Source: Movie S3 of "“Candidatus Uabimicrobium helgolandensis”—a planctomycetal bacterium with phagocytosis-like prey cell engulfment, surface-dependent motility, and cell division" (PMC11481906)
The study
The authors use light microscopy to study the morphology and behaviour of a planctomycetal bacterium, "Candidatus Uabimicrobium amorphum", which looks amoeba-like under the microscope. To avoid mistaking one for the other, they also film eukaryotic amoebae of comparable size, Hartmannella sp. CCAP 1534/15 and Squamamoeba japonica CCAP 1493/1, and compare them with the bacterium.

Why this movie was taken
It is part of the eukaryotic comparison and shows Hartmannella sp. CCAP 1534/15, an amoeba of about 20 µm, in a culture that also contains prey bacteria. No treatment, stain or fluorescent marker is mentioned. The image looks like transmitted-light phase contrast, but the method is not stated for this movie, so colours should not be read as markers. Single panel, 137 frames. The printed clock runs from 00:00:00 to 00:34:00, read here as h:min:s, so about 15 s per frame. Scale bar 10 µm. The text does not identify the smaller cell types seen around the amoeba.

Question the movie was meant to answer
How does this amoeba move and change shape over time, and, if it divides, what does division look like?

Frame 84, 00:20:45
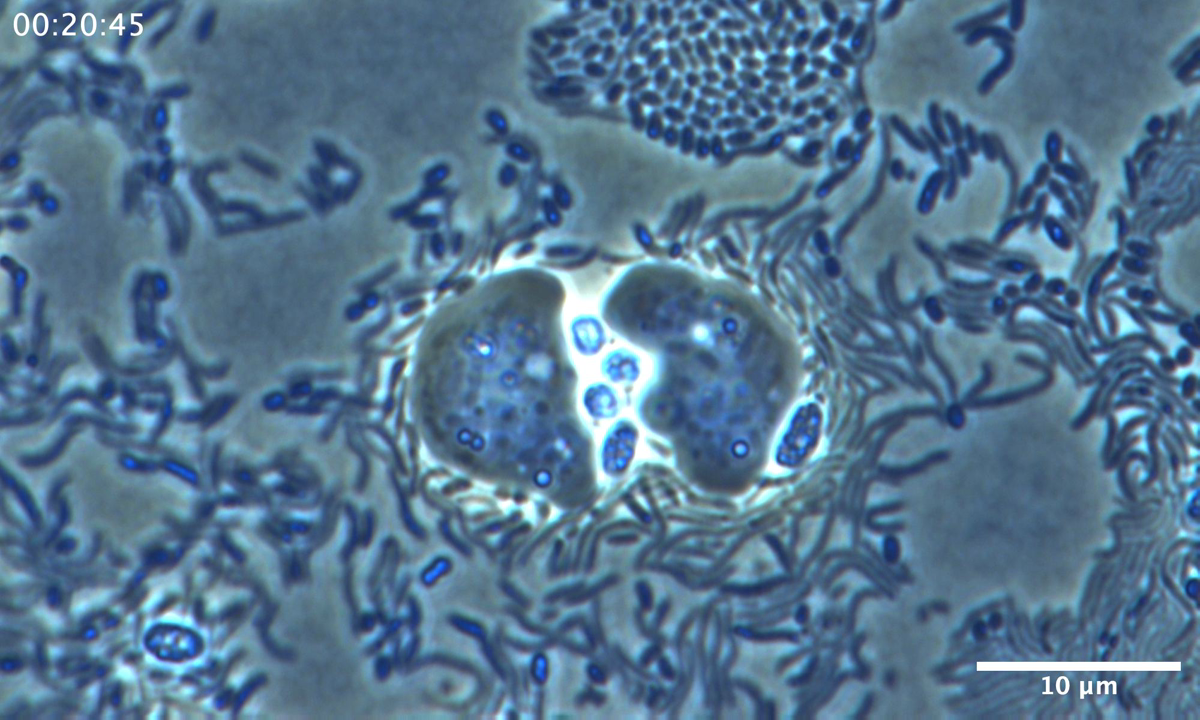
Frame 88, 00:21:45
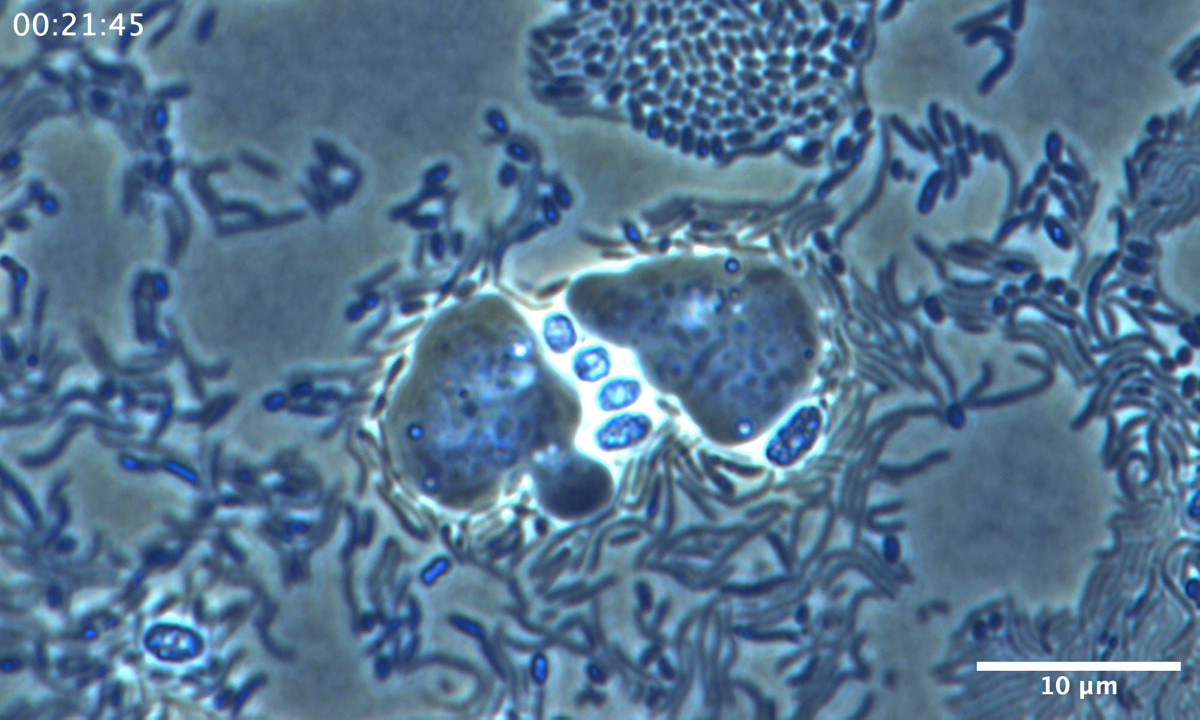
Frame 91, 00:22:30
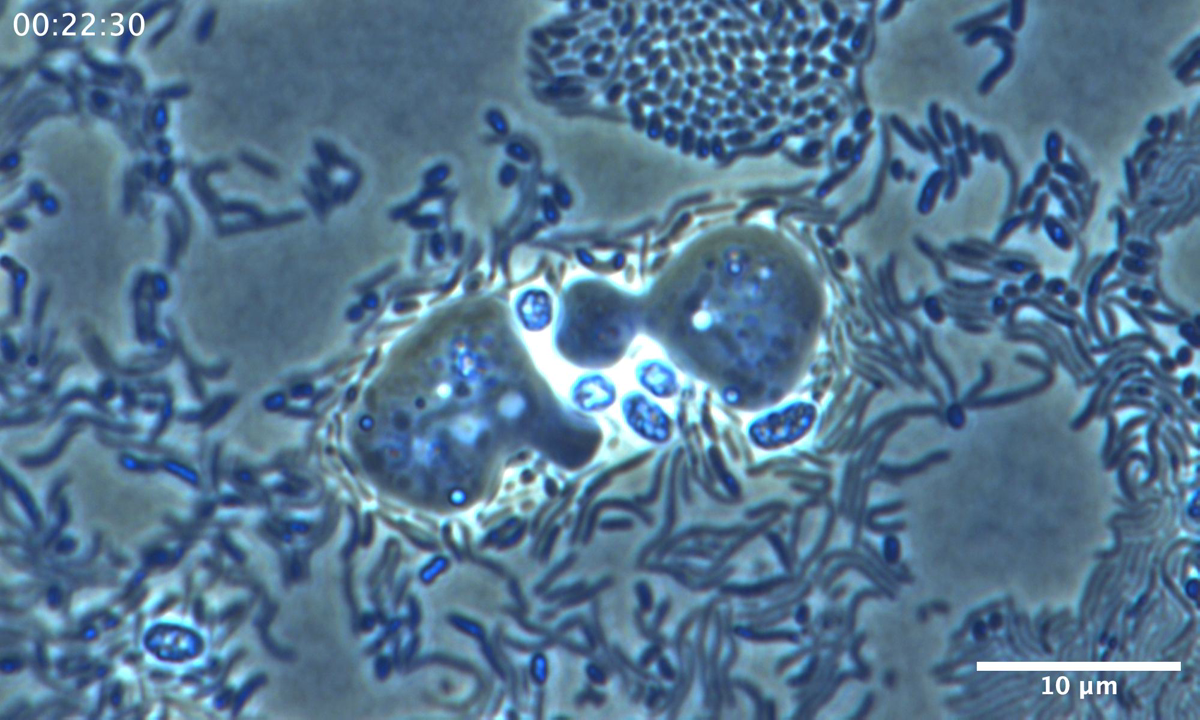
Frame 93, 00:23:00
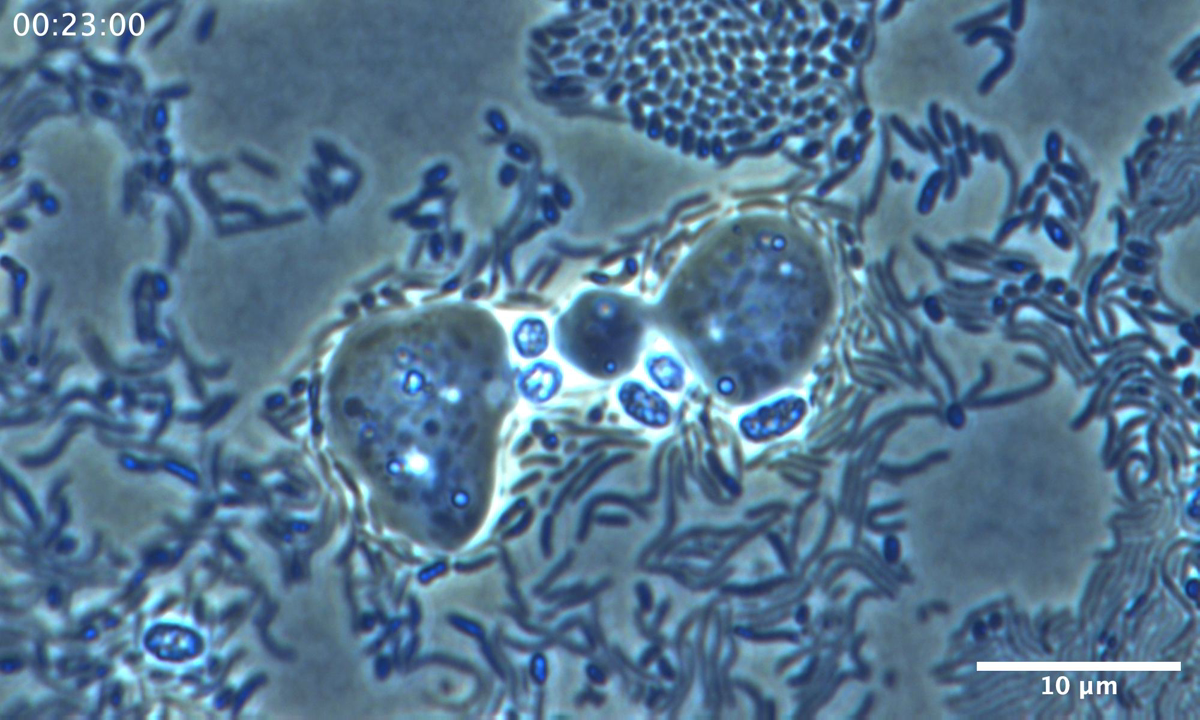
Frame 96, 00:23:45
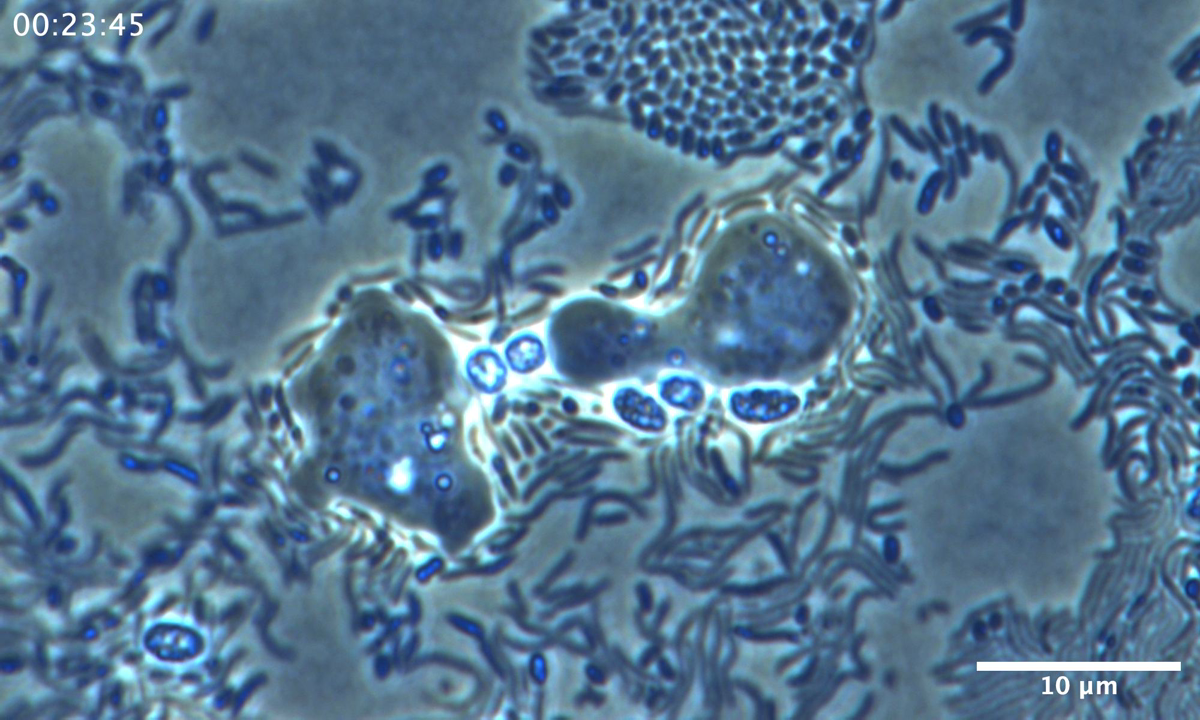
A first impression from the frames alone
A reversible pseudo-furrow forms minutes after real cytokinesis. Seen: about a minute after separation this daughter sends a dark, nearly granule-free lobe over the cleft. The lobe rounds into a knob about 4 µm wide on a neck of roughly 1 µm (23:00–23:15). The neck then widens, droplets pass in and back out, and the knob is absorbed by 24:45. The neck becomes at least as narrow as the cytokinetic bridge at 20:00, yet it reverses. Inference: leftover cleavage-type contractility or local RhoA/myosin activity may persist near the old furrow, or cortex may contract at the base of a large bleb. What decides whether a neck severs or reopens is unexplained. It may be the presence of a nucleus on each side, or a midbody-like signal.

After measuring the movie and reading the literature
New daughter amoeba nearly pinches off a knob
In the one amoeba division filmed, one of the two daughters narrowed the base of a clear lobe to a neck of about 1 µm within three minutes of dividing, then reopened it within 15 seconds and pulled the lobe back in; the cause is not known.

What cannot be settled comes first. There is one division, no label, 15 s between frames, and the one source figure of this division (Fig. S1B) could not be opened. The cause of the event is therefore untested.

What is seen is clear. The bridge is 2-3 µm wide at 19:45 and two bodies are present by 20:30. Both daughters then push a dark lobe from the cleft side, at opposite ends. In the right daughter, 1 of 2, the base of the lobe narrows from 3.7 to about 0.8 µm over 75 s while the lobe rounds into a knob over 4 µm across. By the next frame it is 2.6 µm wide again. The exact minimum depends on the grey level, 0.25-0.94 µm, but the closing and reopening do not. Droplets enter the knob, pass through the reopened neck region, and only a nub remains at 24:45. The neck narrows once more to 1.6-1.9 µm as the knob shrinks.

Is this a leftover furrow? I measured four other dark lobes in the same way. The left daughter's cleft-side lobe reaches 2.2 µm, its later far-corner lobe 2.2 µm, and two smaller lobes of the mother before division 1.6 and 1.9 µm. This cuts both ways. Dark lobes form before division and away from the cleft (3 of 5), so they do not need a recent furrow. Yet the tight neck with a round knob is unique, 1 of 5, and is in a new daughter. Its lower notch lies roughly where the bridge was, but its upper notch is on the outer surface (eye estimate), so the neck is not the old ring.

I favour a bleb or lobopodium formed as movement resumes, narrowed at its base and outcompeted as the cell crawls towards the rod colony. This too is an inference: no membrane detachment or myosin is visible, and whether the cells were under agarose is not stated for this movie. Rods and an ovoid cell beside the neck may contribute.

The paper's text and legends describe rounding, elongation and separation, and that amoebae crawl with pseudopodia, but not this event; Figs 1 and 2 show bacteria. The nearest paper opened reports Dictyostelium reabsorbing anucleate parts beyond a misplaced furrow; contractile bleb necks are known in confined cells. What is left as new is one instance in one Hartmannella daughter. Filming many divisions with myosin II and DNA labels, against confined interphase cells, would decide it.

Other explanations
1. Leftover cytokinetic contractility near the old furrow (first reader), about 15%; untested. For: closure within 2.75 min of separation; both cleft-side lobes belong to new daughters (2 of 2), and the only tight neck is one of them (1 of 5 lobes). The lower notch lies roughly where the bridge was (about 40% along the cleft face in frames 83 and 88, eye estimate). Against: the upper notch is on the outer surface, so the neck is not the old ring; the other cleft-side lobe (left) never gets below 2.2 µm.

2. Pinching by neighbours, about 15%. For: rods in the upper notch and an ovoid cell below at frames 92-94. The lobes of frames 13-17 also lie beside ovoid cells or rods. Against: about 1 µm of gap between ovoid cell and neck at frame 94 (eye estimate), and it reopens with that cell still there. Not tested by force or by a lobe free of neighbours.

3. Optical effect alone, 5%. Against: six-frame smooth trend, found by two methods. For: width at frame 94 changes fourfold with threshold.

Why it reopens: a missing nucleus in the knob is possible, but the nucleus was not visible, so this is untested.

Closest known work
Nearest: PMC7349700 (opened, passages). Dictyostelium, including a cell compressed by agar: a slipped furrow cuts off an anucleate part which is retracted and reintegrated. Same: a constriction reverses and the part is reabsorbed. Differs: failed cytokinesis in myosin-II-null or multinucleate cells.

PMC544570 (opened, passages): NRK daughters cut in anaphase show cytokinesis-like contractions only with the midzone. Differs: microsurgery, before normal separation.

PMC8253594 (opened, passages): confined melanoma leader blebs with myosin-rich necks; long necks and failed retraction without ADF/cofilin. Differs: not tied to division.

PMC12687775 (opened, passages): confined Naegleria blebs; no division in passages read.

Left as new: one instance, in Hartmannella, of a near-severed and then reopened lobe neck in a daughter after completed division. PMC9016623, PMC7374626, PMC2659751, PMC9895069 were seen as titles and openings only.

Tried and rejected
Corrected since the first draft: I had said no comparison lobe narrows below about 2 µm without measuring four of them. Measured now, the mother's lobes reach 1.6 and 1.9 µm.

Whole-field bottleneck tracing leaked through outside bacteria and was discarded. The boxed version is unreliable at low thresholds: it gave 0.3-0.5 µm for the left lobe at frame 89 and 0.4-0.7 µm at frame 91, apparently because small bright vesicles break the mask. A check, which measures between the two outer notches and drops small bright spots, gives 2.0-3.1 and 1.6-3.0 µm there. I prefer a check, but the left neck is thus less certain.

A check notch points were placed by hand, and at frames 79-80 its line meets the vacuole inside the bridge, so those widths are lower bounds. Knob area after frame 94 depends on an arbitrary cut line and is not used. Literature searches found no closer case.

